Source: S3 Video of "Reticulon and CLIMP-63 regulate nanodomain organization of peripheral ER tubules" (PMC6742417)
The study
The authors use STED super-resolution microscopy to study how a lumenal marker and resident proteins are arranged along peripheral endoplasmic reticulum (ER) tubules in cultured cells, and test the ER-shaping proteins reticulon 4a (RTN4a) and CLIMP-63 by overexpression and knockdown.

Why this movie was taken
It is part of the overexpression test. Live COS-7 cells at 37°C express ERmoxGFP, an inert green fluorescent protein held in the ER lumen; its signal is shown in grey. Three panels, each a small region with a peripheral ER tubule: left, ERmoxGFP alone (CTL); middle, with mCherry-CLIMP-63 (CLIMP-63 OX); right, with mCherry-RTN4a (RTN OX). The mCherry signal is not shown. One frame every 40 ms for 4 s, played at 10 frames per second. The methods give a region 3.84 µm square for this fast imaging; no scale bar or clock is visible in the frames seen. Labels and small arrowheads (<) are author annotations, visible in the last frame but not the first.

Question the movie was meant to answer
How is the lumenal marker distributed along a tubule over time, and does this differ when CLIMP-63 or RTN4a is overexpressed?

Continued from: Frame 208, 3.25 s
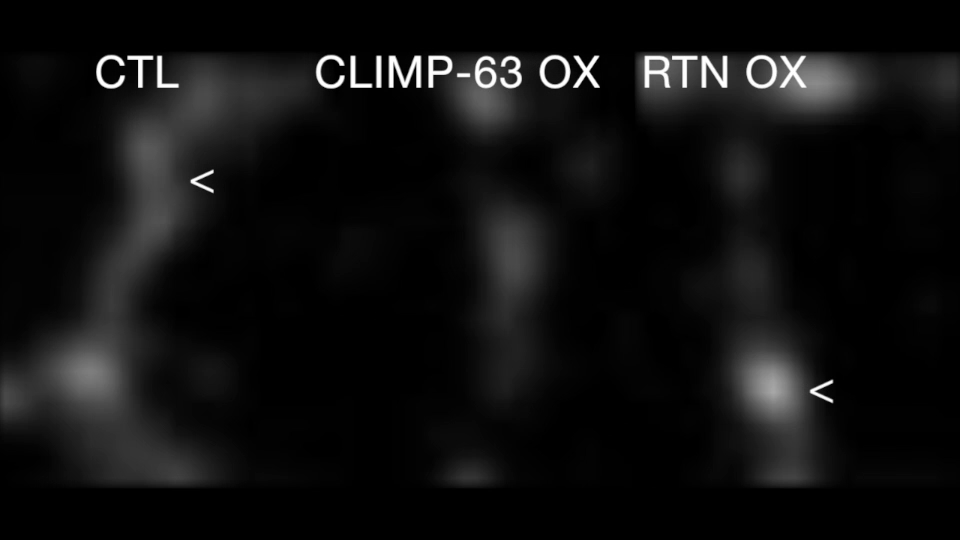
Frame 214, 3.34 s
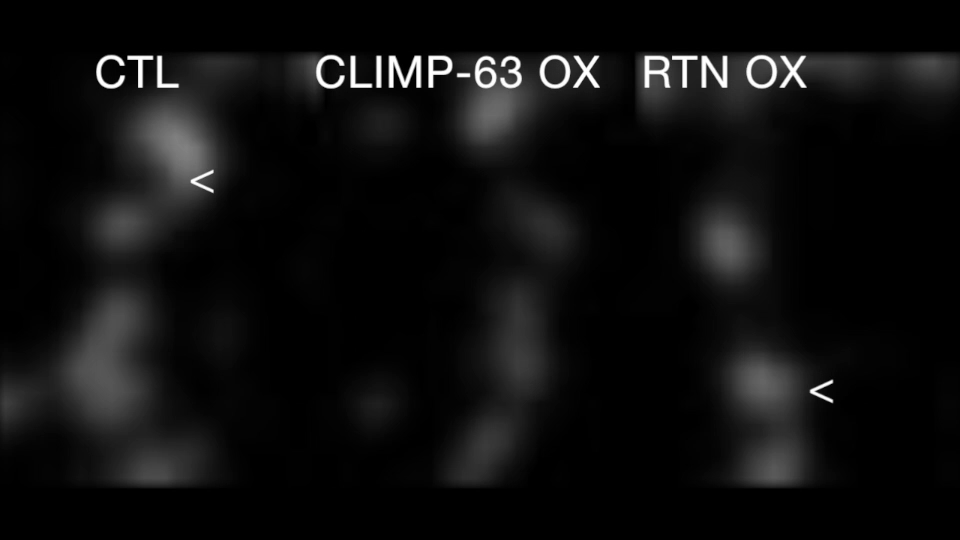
The RTN4a tubule shows a second pool of lumenal marker in mid-tubule, present in two successive acquisitions. A distinct bead appears there at 3.29 s while the arrowhead pool is at its brightest and joined to the basal ER. By 3.34 s the bead is stronger and slightly farther up, as the arrowhead pool fades to about the same level. Both fill at first, so simple transfer between them is not shown. This resembles the split at 3.11 s, and two stretches prone to widening with a narrow neck between would fit, but two acquisitions are too few to exclude chance.

The control lumen goes from an even column to separate pools at and below its arrowhead, while its junction stays filled and changes shape. Beading therefore arises without either shaper overexpressed.

With CLIMP-63, two beads give way to a curved chain of dim segments reaching the lower tubule, probably as the tubule also bends.

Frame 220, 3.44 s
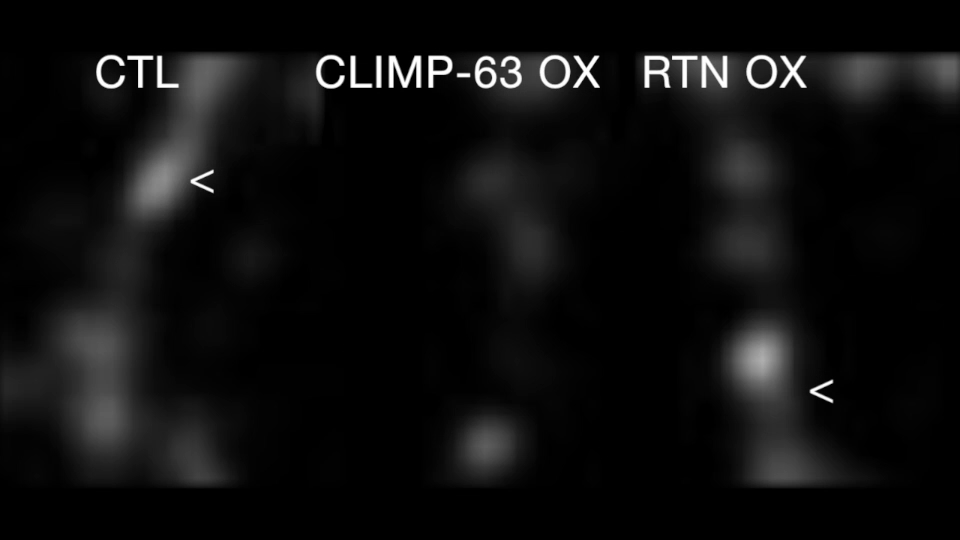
The control lumen gathers its marker into a compact pool at its favoured site, then relaxes. The broad pool above the arrowhead rounds up and brightens by 3.39 s, while the bead below it fades into a dim but continuous neck. One acquisition later the pool is weaker and elongated at the arrowhead, joined to a filled column reaching the upper ER. Widening then narrowing of one stretch would fit, though the tubule also straightens and could be changing focus. Its junction stays filled.

The RTN4a tubule's second site, in mid-tubule, persists but weakens, joined by a bead above it, so this upper stretch is less consistently underfilled than before. Meanwhile the arrowhead pool stretches into a column toward the basal ER, then condenses into a bright pool just above the arrowhead.

With CLIMP-63, the curved lumen straightens into a row of beads, then keeps one strong low bead, lying between two earlier ones, below a nearly empty stretch. As at 3.15 s, merging is possible but not shown.

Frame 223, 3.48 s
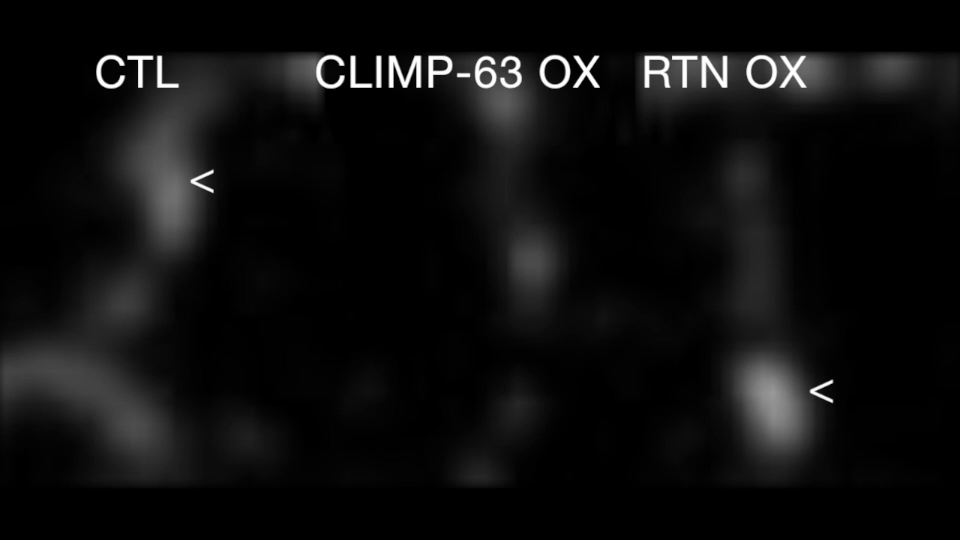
The control lumen fills its side tubule and the lower tubule as one smooth arc, which fits these arms meeting at an open junction, although a tubule crossing just above or below cannot be excluded in a flat image. The rounded pools at the junction are gone, and a dim neck with one bead now links it to the arrowhead pool, which has lengthened downward. The main tubule has been bowed out toward the side arm since that arm appeared, so the side tubule may be pulling it.

The RTN4a tubule's pool, just above the arrowhead before, now spans it and is longer, as marker in the basal ER below fades. The wide stretch may have extended toward the base, drawing marker in, but transfer is not shown. The two upper beads become a thin, faint column, so the second site was temporary.

With CLIMP-63, the strong low bead largely disappears and mid-tubule fills instead, with marker reaching the upper ER. The low site again empties within one acquisition.

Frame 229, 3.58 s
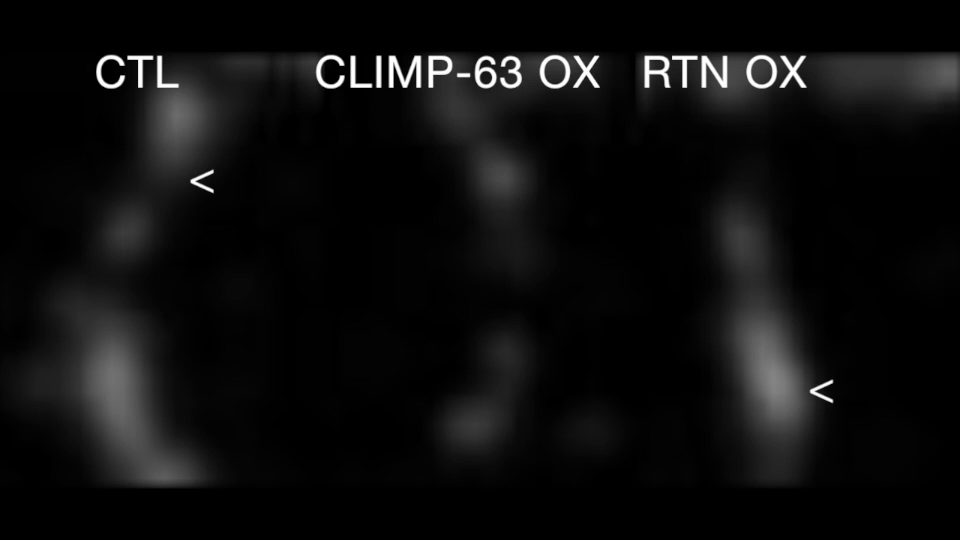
The RTN4a tubule opens its lumen upward, filling the stretch that has usually been underfilled. Its strong arrowhead pool first spreads within one acquisition into a dimmer column reaching the basal ER, while a bead appears in the upper tubule. By 3.58 s the lumen forms one tapering column from that bead to a maximum beside the arrowhead, and the base dims again. Any neck between the two sites is therefore reversible, though transfer between them is not shown.

The control lumen loses its arrowhead pool, leaving a dim break below a pool near the upper ER. Its smooth arc becomes beads, then a bright, bent column past the junction, as the side tubule fades to less than half its brightness. The same arm thus switches between even and beaded filling within single acquisitions, which real narrowing, photon noise or movement through focus could each produce.

With CLIMP-63, the mid-tubule bead fades as an upper bead appears, and the lower beads then return beyond a dark gap.

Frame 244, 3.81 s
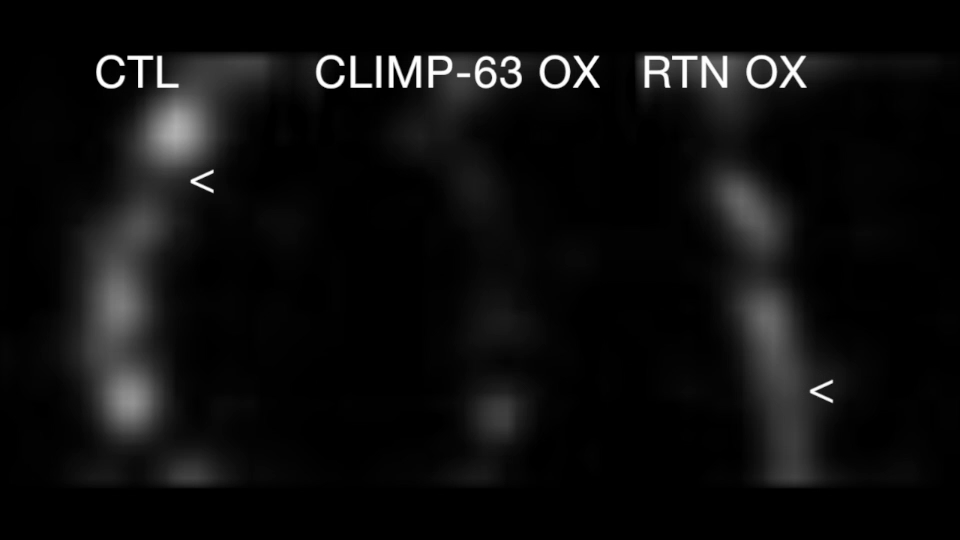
The RTN4a tubule now keeps its upper stretch filled in every acquisition, so the underfilling I stressed earlier was a phase rather than a fixed effect of the shaper. Its lumen is a nearly even column to the basal ER at 3.65 s, separates an upper bead by 3.70 s, reconnects at 3.73 s, and forms two compact pools at 3.76 s. The arrowhead pool then flattens into a basal column, leaving a dim neck below the upper pool, and barely exceeds the rest of the tubule for once. The whole tubule is also about 40% brighter than over the first 3 s, so it may simply lie better in focus, or its lumen may have widened.

The control tubule loses its side arm: the arm is still visible at 3.65 s beside a broad junction patch, and gone one acquisition later, after roughly 0.65 s in view. The bowed main tubule straightens with it, as if a pull had been released, though a neighbouring tubule drifting past would look similar. Marker later gathers just below the arrowhead (3.73–3.76 s), then in a bright pool above it, with a dim neck between.

With CLIMP-63, a row of beads at 3.70 s thins to one low bead on a nearly dark tubule, so low signal still limits interpretation. Neither shaper visibly stops the changes.

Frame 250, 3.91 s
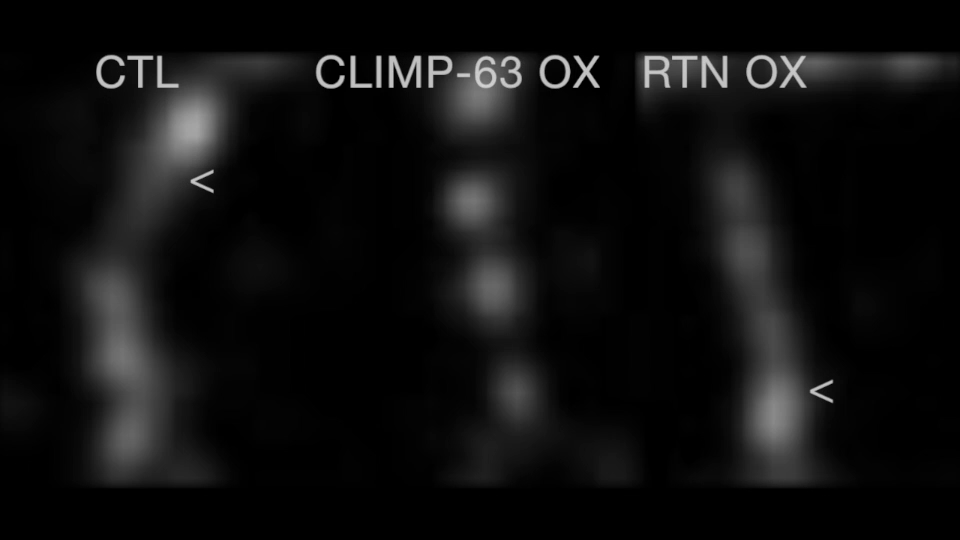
The CLIMP-63 tubule brightens again almost at once, so its near-darkness in my last note was not loss of marker or a lasting collapse of the lumen. Within one acquisition it carries an elongated upper pool and two beads. By the next, the upper pool has rounded up, giving three compact beads below a bright spot at the upper ER. The whole tubule becomes about 2.7 times brighter over these two acquisitions, which points to membrane moving back into focus, with photon noise, rather than many necks opening together. The three beads lie close to their previous places, which could mark wide stretches, but two acquisitions are little evidence for that.

The control lumen spreads its upper pool into a column linked to two lower pools, then re-forms it just above the arrowhead as the lower pools elongate and join.

The RTN4a tubule loses its neck: its two pools become a continuous column, then concentrate again just below the arrowhead while the upper stretch stays filled. All three lumens thus remain uneven and changeable; one tubule each cannot establish how either shaper alters this.

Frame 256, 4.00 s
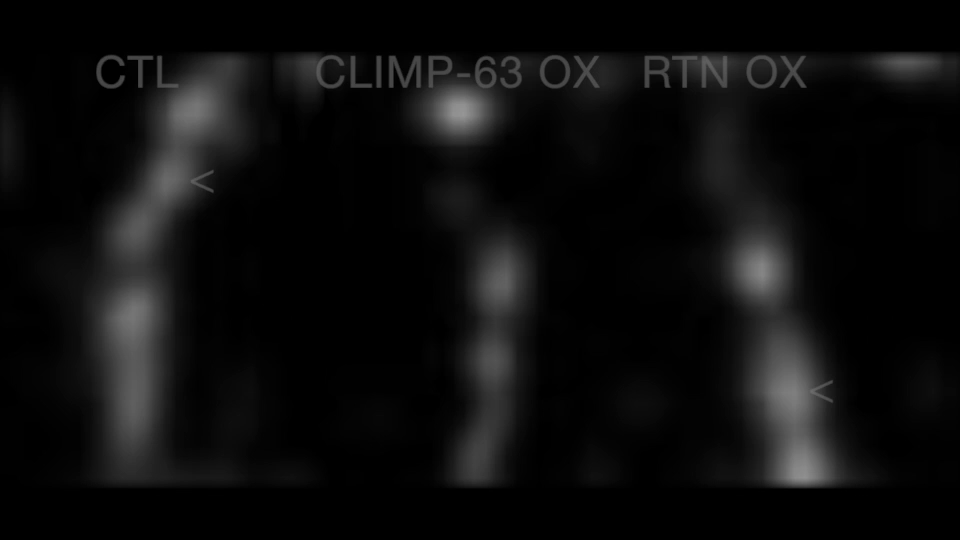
The lumens are still reshaping in the last two acquisitions, and no neck proves permanent. In the control tubule, the pool above the arrowhead stretches into a short column while the lower pools join into a smooth arc. Marker then fills past the arrowhead as small beads, so the dim neck shifts to just below them. Reversible narrowing at changing places would fit, although the tubule also straightens.

The RTN4a tubule splits its continuous lumen into a mid-tubule pool and a basal one. The mid-tubule pool rounds up as marker extends along the arrowhead, while the uppermost stretch dims, so underfilling there returns and its filled state was also a phase.

With CLIMP-63, the three beads fade to one faint bead, then a beaded lower column and a bright upper pool appear. This second near-whole-tubule swing favours movement through focus or photon noise over simultaneous narrowing everywhere. Beading and refilling thus occur in all three conditions, but one tubule each cannot show whether the shapers alter their frequency or size.

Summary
The peripheral ER tubule is a membrane tube whose lumen is continuous with the rest of the network. Soluble ERmoxGFP should even out within it in tens of milliseconds, so a place that stays bright probably marks wider lumen. Two things happen on different time scales. Single beads and gaps change from one acquisition to the next in all three tubules, with almost no memory once the average pattern is removed (correlation 0.03–0.17). A fixed pattern imaged with some tens of photons per tubule would look much the same, so these splits and mergers are not secure events. Beneath them, the RTN4a tubule keeps a favoured site: the stretch beside its arrowhead exceeds the tubule's average in all 86 acquisitions, weakest near 3.81 s, when the upper stretch fills. The control has two weaker sites, near its arrowhead (above average in 75% of acquisitions) and lower down (88%). The CLIMP-63 tubule has none beyond chance. The control also gains a side arm from 3.00 to 3.65 s while it bows outward, then loses it and straightens. Whole-tubule swings with CLIMP-63 (3.81–4.00 s) suggest focus or photon noise. The 86 acquisitions at 40 ms make 3.4 s, so the times given run slightly long.

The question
The movie answers this for these three tubules. Along a tubule, the marker forms discontinuous pools that look different in every acquisition. Over time, the pattern persists most with RTN4a (successive acquisitions correlate at 0.68, and at 0.59 twenty acquisitions apart), less in the control (0.41 and 0.34), and hardly at all with CLIMP-63 (0.04 and 0.10). This matches the authors' arrowheads, on the control and RTN4a tubules but not CLIMP-63. Their knockdown movie, where such marks show stable sites, has them on the control and CLIMP-63 knockdown tubules but not the RTN4 knockdown. So RTN4a overexpression goes with a stable lumenal site and CLIMP-63 overexpression with a pattern lacking one. Dimness alone is not the reason, since the RTN4a tubule is only modestly brighter than the CLIMP-63 one and dimmer than the control. Whether this holds in general needs many tubules; there is one each here, the mCherry is not shown, and the RTN4a site lies close to the basal ER.

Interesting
1. The RTN4a site outlasts free diffusion many times over (0.00–4.00 s). Fly reticulon expressed in COS-7 cells constricts ER tubules [PMC6876568], so excess RTN4a may narrow the flanks and leave one wide stretch between them. I am confident of the persistence, not of the cause. Dual-colour STED of lumen and RTN4a along the moving tubule would test it.

2. The control bows toward its side arm while the arm is visible and straightens when it goes (3.00–3.66 s). A transient junction may have pulled the tubule, or a neighbour may only have passed by. My confidence is low to moderate. Volumetric imaging with a membrane marker would separate the two.

3. One RTN4a pool becomes two around a neck, then one again (3.11–3.15 s). A pinch could push contents both ways, as proposed for lumenal flow, but modelling finds tubule pinching too weak to drive transport [PMC11643642], and noise could split a pool. My confidence is low. Faster imaging with single-particle tracking should show outward movement during a real pinch.

